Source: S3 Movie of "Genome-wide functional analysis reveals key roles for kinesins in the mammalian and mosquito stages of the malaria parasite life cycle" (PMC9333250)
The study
The authors tag, delete or knock down each of the nine kinesins (microtubule motor proteins) of the rodent malaria parasite Plasmodium berghei, and examine the parasites through their stages in mouse and mosquito.

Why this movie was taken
It is the control in a motility assay comparing sporozoites of the parental line (WTGFP) with sporozoites lacking kinesin-20; this file shows WTGFP only. Sporozoites were taken from salivary glands of Anopheles stephensi mosquitoes 21 days after infection, mixed with Matrigel and sealed under a coverslip. Single panel, differential interference contrast, 63x objective. The parental line expresses GFP, but no fluorescence is shown; grey shades are optical contrast, not a marker. The methods give 1 frame every 2 s for 100 cycles; this file has 90 frames, so the exact timing is unsure. No clock, scale bar or label is seen in the first and last frames.

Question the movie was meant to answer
Does a control salivary gland sporozoite move in Matrigel, and if so, how do its position and shape change over time?

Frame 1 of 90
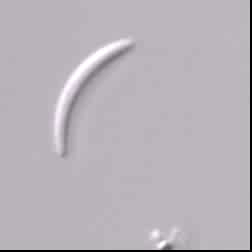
The cell is a single salivary gland sporozoite, the form of *Plasmodium* that a mosquito injects into skin and that must glide through tissue to reach a blood vessel and then the liver. From other work, it has no cilium or flagellum. Beneath its plasma membrane, myosin A anchored at the inner membrane complex drives actin filaments rearward. These are coupled to adhesins such as TRAP, which are secreted at the apical end and grip the surroundings, so the cell slides forward without crawling protrusions. Subpellicular microtubules running back from the apical polar ring help keep it slender and curved, and that curvature usually produces circular paths on flat surfaces and helical ones in gels (PMC12884444).

Kinesins are not the gliding motor, so losing kinesin-20 could affect movement only indirectly, for example through how the cell is built. This control shows what an intact parasite does in Matrigel.

Here the sporozoite is a smooth, evenly slim crescent, in focus along nearly its whole length, so it lies roughly flat in the optical plane. That shape fits a mature, intact cell with an ordered cortex. A single frame cannot show whether it is gliding, and neither tip can yet be confidently called apical; the direction of travel should suggest which one leads.

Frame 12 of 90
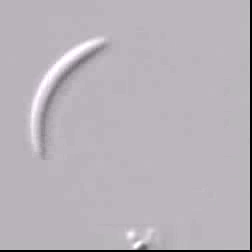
The sporozoite is gliding actively: it completes almost exactly one circle in 11 frames, convex side outward, with the same tip leading throughout. By direction of travel, that tip is probably the apical end. The lap covers about three and a half body lengths. If frames are 2 s apart, it takes about 22 s, or around 1.7 µm/s for a typical 10–12 µm cell, within the 1–2 µm/s known for gliding sporozoites on glass (PMC12884444). The pace is already uneven, with the longest steps at the start and end of the lap and steps of little more than half that size between, perhaps from changing adhesion or from uneven frame timing.

The crescent keeps its length and bend while its body follows the arc, as expected if a stiff microtubule-supported cortex sets the curve and actomyosin moves adhesins rearward. Its fading at some points matches its changing angle to the DIC shear.

The cell finishes displaced, but the debris has shifted similarly, so this is mostly field drift and the parasite made almost no net advance. Such a closed circle suggests gliding in one plane, perhaps along the coverslip, although a tight helix viewed end-on remains possible.

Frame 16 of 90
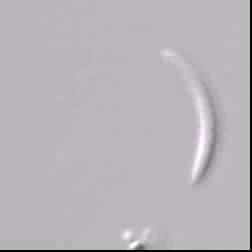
The sporozoite has begun another lap without pausing or reversing. The same, probably apical, tip leads as the cell sweeps through a little over a third of a turn in four frames, at much the same pace as before. Its rear tip reaches about where its front tip had been three frames earlier, so the body slides along its own curved track with little sideways slip. That is what gliding predicts if adhesions stay fixed to the surroundings while actomyosin passes them rearward and the cell advances by about its own length. Progress dips slightly in the middle, perhaps from adhesion turnover, though one short step is weak evidence.

Tip-to-tip distance barely changes, so the cortex holds its bend under load. The apparent mid-body kink falls where DIC contrast reverses, so it is not good evidence of flexing. Both tips stay visible and the arc still matches the earlier circle, favouring nearly planar gliding over a steep helix.

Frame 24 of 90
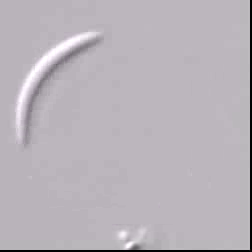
The sporozoite is still gliding the same way round, with no reversal or visible stop. It turns through nearly two-thirds of a circle in eight frames, with the same tip leading. Added to the earlier third of a turn, this completes a second lap in about 12 frames, against 11 for the first.

Within this arc the cell slows by about a quarter on the far side of the circle from where it began, then makes its longest step just before the current frame. Front and rear tips speed up and slow down together, and tip-to-tip length stays nearly constant, so the cell moves as one stiff unit. Sporozoites on glass show similar stick-slip as adhesions form and release, probably the cause here too, although missing frames could exaggerate the last step.

The body's bend roughly matches the radius of the path, supporting the idea that the cortex sets the circle. The slightly tighter bend now may be only DIC shading.

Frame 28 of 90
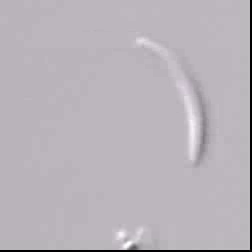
The sporozoite is into its third lap, still led by the same tip, but its speed is now clearly uneven. It turns about a third of a circle in four frames, close to its earlier average, yet most of that comes in the first two steps, after which it slows to little more than half its peak speed without stopping. Front and rear tips change speed together and tip-to-tip length varies by only a few per cent, so the whole cell speeds up and slows rather than stretching against a held end.

Stronger adhesion, slower release of adhesins at the rear, or fewer engaged motors could each cause this; stick-slip remains plausible. A dropped frame might explain the largest step, but two successive slow steps fit a real slowdown.

The rear follows the front's track closely, so grip still prevents sideways slip. The body looks slightly straighter now, but its bright DIC edge has switched from the outer to the inner side, so real unbending is unproven.

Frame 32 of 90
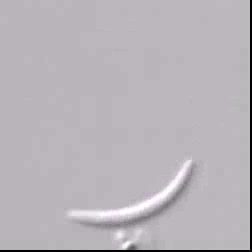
The sporozoite keeps gliding in the same direction, at a reduced but steady pace. It covers about a quarter turn in four frames, whereas the first lap's rate would give more than a third. The steps differ by only about a tenth, so the slowdown in the last note has lasted rather than ended in a sudden release. That weakens stick-slip as its explanation; slower adhesin turnover or less motor output is more likely, though neither is visible and irregular frame timing could contribute.

The rear tip now reaches where the front tip was four frames ago, against three earlier, so the cell advances one body length more slowly but still without obvious sideways slip. Tip-to-tip length and bend stay nearly constant while the bright edge remains on the inner side, giving no support for real unbending. The parasite also passes beside the debris without stalling or visibly turning aside, so the debris does not seem to obstruct it.

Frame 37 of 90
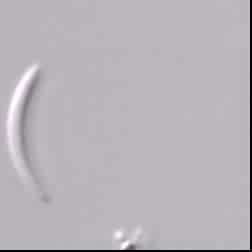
The sporozoite keeps gliding the same way round, but its slowdown now deepens and then partly lifts. It turns through just under a third of a circle in five frames. The shortest step comes between frames 34 and 35, and the next two are about half again as long, though still below the first-lap average. Both tips share this dip and recovery while tip-to-tip length barely changes, so the rear is not being held while the front pulls ahead.

Renewed speed-up revives stick-slip, which the last note played down: adhesins may release from rear contacts, or more motors may engage, though uneven frame timing could mimic either. The rear passes closest to the debris during the slowest step, so a brief contact there is possible, but the slowing began earlier.

The bright DIC edge is now back on the outer side, yet the bend is nearly unchanged, which supports an optical cause for the apparent straightening and a cortex that holds its curve.

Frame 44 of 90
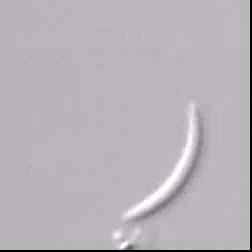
The sporozoite has regained its first-lap speed, so the earlier slowdown was reversible rather than a lasting loss of motor power, energy or adhesins. It turns through about three-fifths of a circle in seven frames, led by the same tip. By running tally, it finished its slow third lap in about 14 frames, against 11 and 12 before. The first four steps average the first lap's pace, followed by a step about a quarter shorter, a near-full one and another short one.

Both tips share these changes while tip-to-tip length varies by only a few per cent, so the whole cell gains and loses speed. Repeated formation and release of adhesions would probably produce this, though irregular frame timing could too. The leading tip now nears the debris during a short step, but the first short step came well away from it, so debris is not needed to explain slowing.

At its faster pace, the rear again reaches the front's former position in three frames, showing grip without obvious sideways slip.

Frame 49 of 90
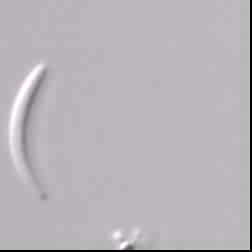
The sporozoite holds its recovered pace and has nearly closed a fourth lap, by running tally, in about 11 frames. It turns through just over two-fifths of a circle in five frames, led by the same tip. Four steps stay near the first-lap rate, but the one between frames 47 and 48 is about a third shorter, and full speed returns at once. Both tips share that dip while tip-to-tip length stays constant, so the whole cell briefly slows.

The front and mid-body pass the debris without slowing; the short step comes as the rear tip leaves it, about where the slowest step fell a lap earlier. This strengthens the case for a local effect, perhaps rear contact or a stickier patch beneath the cell, although two coincidences are few and other slow steps lay elsewhere.

The rear reaches the front's frame-44 position exactly three frames later, again showing little slip. The rear tip now looks thin and dark, which could be DIC shading or slight tilt.

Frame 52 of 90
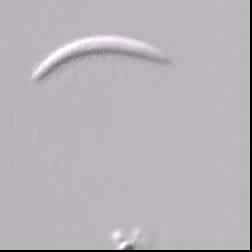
The sporozoite closes its fourth lap at a reduced pace, then speeds up as it starts its fifth, still led by the same, probably apical, tip. It turns through just under a quarter of a circle in three frames. The first two steps are roughly a quarter to a third shorter in angle than the first-lap average, while the last slightly exceeds it. Both tips accelerate together, so a change in whole-cell traction is likely: release of rear adhesions or engagement of more motors could produce it, though uneven frame timing could too.

This slow phase falls well away from the visible debris, weakening the last note's case for a local effect there. The rear follows the front's track but stops slightly short of its frame-49 position, as expected from the slower start without obvious sideways slip.

The leading tip now looks thin and dark while the rear looks normal again. That swap favours DIC shading over a tilted rear, and the few-per-cent greater tip-to-tip length does not establish real straightening.

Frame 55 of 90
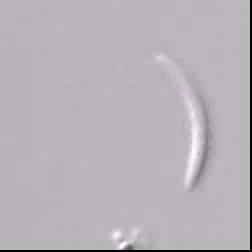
The sporozoite keeps gliding at a steady pace, led by the same tip, so the acceleration in the last note did not continue. It turns through just under a quarter of a circle in three nearly equal steps, each about 15% below the first-lap average. That puts it a little over a third of the way round its fifth lap. If frames are 2 s apart and the cell is about 11 µm long, it moves at roughly 1.4–1.5 µm/s. Grip and release are probably balanced for now, with no visible stick-slip.

Tip-to-tip length varies by only a few per cent, so the cortex holds its bend and the slight straightening suspected in the last note finds no support. The rear follows the front's track but again stops just short of its frame-52 position, as this pace predicts without obvious sideways slip.

The low-contrast stretch passes from the leading tip through the mid-body to the rear as each reaches the same orientation, which strongly supports DIC shading over local tilt or thinning.

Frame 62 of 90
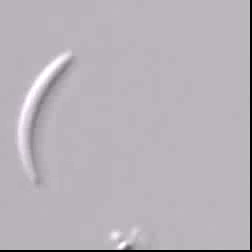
The sporozoite keeps gliding without reversal or visible stop, all but completing a fifth lap that takes about 12–13 frames by running tally. It turns through nearly three-fifths of a circle in seven frames, about 10% below its first-lap rate. Nearly five laps in one direction imply that actomyosin keeps pulling adhesins rearward along a fixed polarity. In other work, consistent circling has been linked to the polarised arrangement of the subpellicular microtubules (PMC6669926), which may also operate here.

The parasite passes against the debris with little slowing and without moving it or visibly changing path. As the rear leaves, the next step is slightly short, but much less so than a lap earlier, so rear contact is still weakly supported as a cause of braking.

The rear again stops just short of the front's position three frames before, showing little sideways slip. Tip-to-tip length varies by only about 5%, consistent with a cortex that holds its bend during debris contact.

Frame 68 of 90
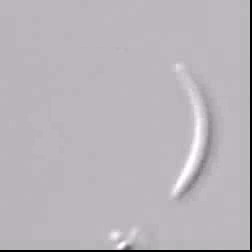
The sporozoite is still gliding, now about two-fifths of the way round its sixth lap with the same tip leading, but its speed again rises and falls. It turns through just under half a circle in six frames, about 15% below its first-lap average. The first and last steps are shortest, and the longest is about half again as large. Because the longest steps match or slightly exceed first-lap pace, it has probably not lost motor capacity.

Both short steps occur while the cell is clear of the debris, further weakening rear contact as the main brake. Cycles of adhesion and release remain plausible, but uneven frame timing would also slow both tips together.

The rear still stops just short of the front's position three frames earlier, so grip prevents obvious sideways slip. The cell now looks flatter, yet tip-to-tip length is slightly shorter rather than longer, which argues against true unbending; the faint stretch near the rear fits the DIC shading seen before.

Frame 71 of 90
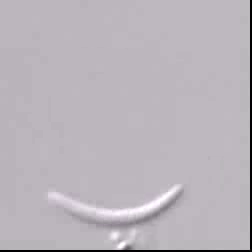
The sporozoite slows, then surges, still gliding the same way behind the same, probably apical, tip. It turns through just under a quarter of a circle, reaching about two-thirds of its sixth lap. The first two steps are about a fifth to a quarter shorter in angle than the first-lap average, while the last slightly exceeds it. Both tips surge together and tip-to-tip length varies by only about 4%, so the rear is not stretching against a held contact. Coordinated release of adhesions or renewed motor engagement could explain this, though uneven frame timing remains possible.

The slow steps occur as the front approaches and passes the debris, but the fast step comes while the mid-body lies closest to it. The debris stays put, so simple obstruction is unlikely.

The rear stops slightly short of the front's frame-68 position, again with little sideways slip. The curved body still follows its path, consistent with a cortex that maintains its bend during acceleration.

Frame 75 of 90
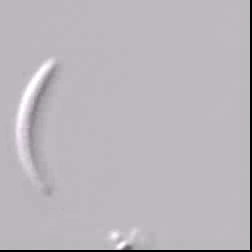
The sporozoite has slowed overall and now takes one of its shortest steps, though it keeps gliding behind the same tip and has nearly closed a sixth lap. It turns through just over a quarter of a circle in four frames, about a quarter below its first-lap rate. The first three steps are nearly equal, each about a fifth below that rate, while the last falls to little more than half of it. Both tips slow together and tip-to-tip length changes little, so traction probably changes along the whole cell, through slower adhesin release or fewer engaged motors, unless frame timing is uneven.

The rear passes the debris without slowing and the shortest step comes once the cell is clear of it, which further weakens the idea that rear contact there brakes the cell.

The rear now reaches the front's frame-71 position almost exactly, one body length in four frames, so grip still prevents obvious sideways slip despite the slower drive.

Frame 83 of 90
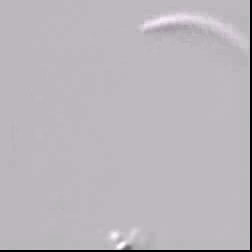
The sporozoite stops circling and, for the first time, slips sideways, so its grip has probably weakened or been lost. It first closes the sixth lap and turns just over a quarter circle in all by frame 79, still led by the same tip. Turning then ends within one frame: from 79 to 81 it barely moves, by a third of its usual step and then less, before its displacement picks up again. Over the four frames to the present it turns only about 10° while shifting about half a body length forward and outward. Both tips move almost together from frame 79 to 80, so the leading end is carried across its own axis and the rear no longer follows the front's track.

The debris stays fixed and sharp while the parasite fades at a similar orientation, ruling out field drift and a simple focus change. The cell has probably risen or sunk out of the focal plane, either detached and carried by local flow or gliding into a three-dimensional path; the near-loss of turning favours detachment.

Tip-to-tip length stays nearly constant through frame 82, so the cortex keeps its bend even off the circle. The leading tip has now left the field, so length can no longer be checked.

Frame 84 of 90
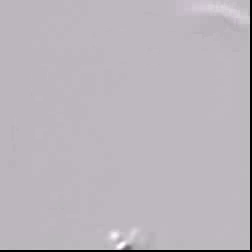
The sporozoite keeps slipping off its circle and is now leaving the field, in its largest step since it broke away. The visible rear moves about a quarter of a body length forward and outward in a single frame, which resembles the earlier gliding pace, so speed alone cannot show that the motor is driving it.

The path says more: the rear and the visible body lie outside the cell's former track, where anchored gliding would have kept them on it. That strengthens the case for lost traction, probably through released adhesions, with fluid or the surrounding gel carrying the cell. The debris stays fixed and sharp, which excludes stage movement but not flow, since debris may be stuck down. Gliding out of plane remains possible.

The body has faded further, consistent with continued movement out of focus, so its exact rear tip is uncertain. The visible stretch still curves the same way, but too little remains to measure bend or turning.

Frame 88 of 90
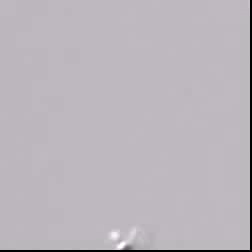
The sporozoite has now left the field, so whether it lost its grip or kept gliding on a new path can no longer be settled. Its faint rear shifts outward again by frame 85, by roughly half the stretch of body still visible a frame before, and nothing remains from frame 86 on. That exit continues the earlier outward movement rather than turning back toward the old circle, which fits released adhesions and passive carriage. Motor-driven gliding into another plane remains possible, and fading out of focus may have hastened the disappearance. The debris stays sharp and in place, so the stage did not move.

Three empty frames are too few to tell whether the parasite re-adheres, since a lap took 11 frames or more. For this control, the record is about six one-way laps with a nearly constant bend, then departure. An intact parasite can thus abandon its circle, so a similar exit by a kinesin-20 mutant would not by itself indicate a defect.

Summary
A salivary gland sporozoite glides without a flagellum. From other work, actomyosin beneath its plasma membrane pulls secreted adhesins rearward, while a microtubule-supported cortex keeps it slender and curved. This parasite glided for about six one-way laps with the same, probably apical, tip leading. If frames are 2 s apart, the first lap took about 22 s (frames 1–12), at roughly 1.7 µm/s for a cell of typical length, since each lap is about three and a half body lengths. Later laps took about 12–14 frames, with a slowdown around frames 28–37, recovery by frame 44 and slowing again near frame 75. Front and rear changed speed together, length and bend stayed nearly constant, and the rear followed the front's track, so traction probably varied across a stiff, gripping cell. After frame 79 (about 2 min 36 s), the cell stopped turning, almost halted for two frames, then shifted off its circle and faded out of focus. Nothing remained from frame 86 (about 2 min 50 s). Lost adhesion is the likeliest cause, but gliding out of plane remains possible.

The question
Yes: this control sporozoite moves in Matrigel. The movie answers this clearly for one cell. Frames 1–12 show a full lap, and frames through 79 show continued circling without reversal or visible stop; debris beside the path gives a fixed reference. Most displacement was cyclic: once field drift is removed, the circle's centre wandered by less than a tenth of a body length until departure. The crescent rotated around the circle while keeping its bend within measurement limits; apparent straightening tracked orientation and fits DIC shading. Absolute speed is only partly answered because timing is unsure and there is no scale bar. Frames 80–85 do not show whether the exit was active. One control cell cannot establish a population rate or any effect of kinesin-20; the companion movie of one kinesin-20-deleted sporozoite also shows continuous one-way circling, about 25° per frame against about 29° here.

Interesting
1. The whole cell slows and recovers, even away from debris, and steps within the first lap already differ about twofold. Adhesion turnover or motor engagement may fluctuate; on soft gels, a fall in peak traction force precedes speed peaks in other sporozoites (PMC12884444). I am moderately confident in the slowdowns but not in their cause. Timestamped faster imaging with traction or interference-reflection microscopy, plus mild actin perturbation, could test this.

2. After six regular laps, the parasite abruptly stops turning, slips off its track and loses focus. This could be adhesion failure, or a switch to gliding through gel, which in skin could aid dispersal. The departure is certain; detachment is only probable. Fast z-stacks with tracer beads and a wider field would separate gliding from flow.

3. Body bend roughly matches path radius, and the cell circles only one way, clockwise as displayed, as does the mutant in the companion movie. On flat supports sporozoites mostly circle counter-clockwise, and lines with fewer microtubules do so less reliably (PMC6669926). Clockwise here may only mean that the cell glides on the opposite surface or that the image is flipped. Cortical architecture may set both radius and handedness. The match is fairly firm; the cause is a guess. Comparing many cells, with calibrated orientation, microtubule labelling and mutants of altered curvature, would test it.

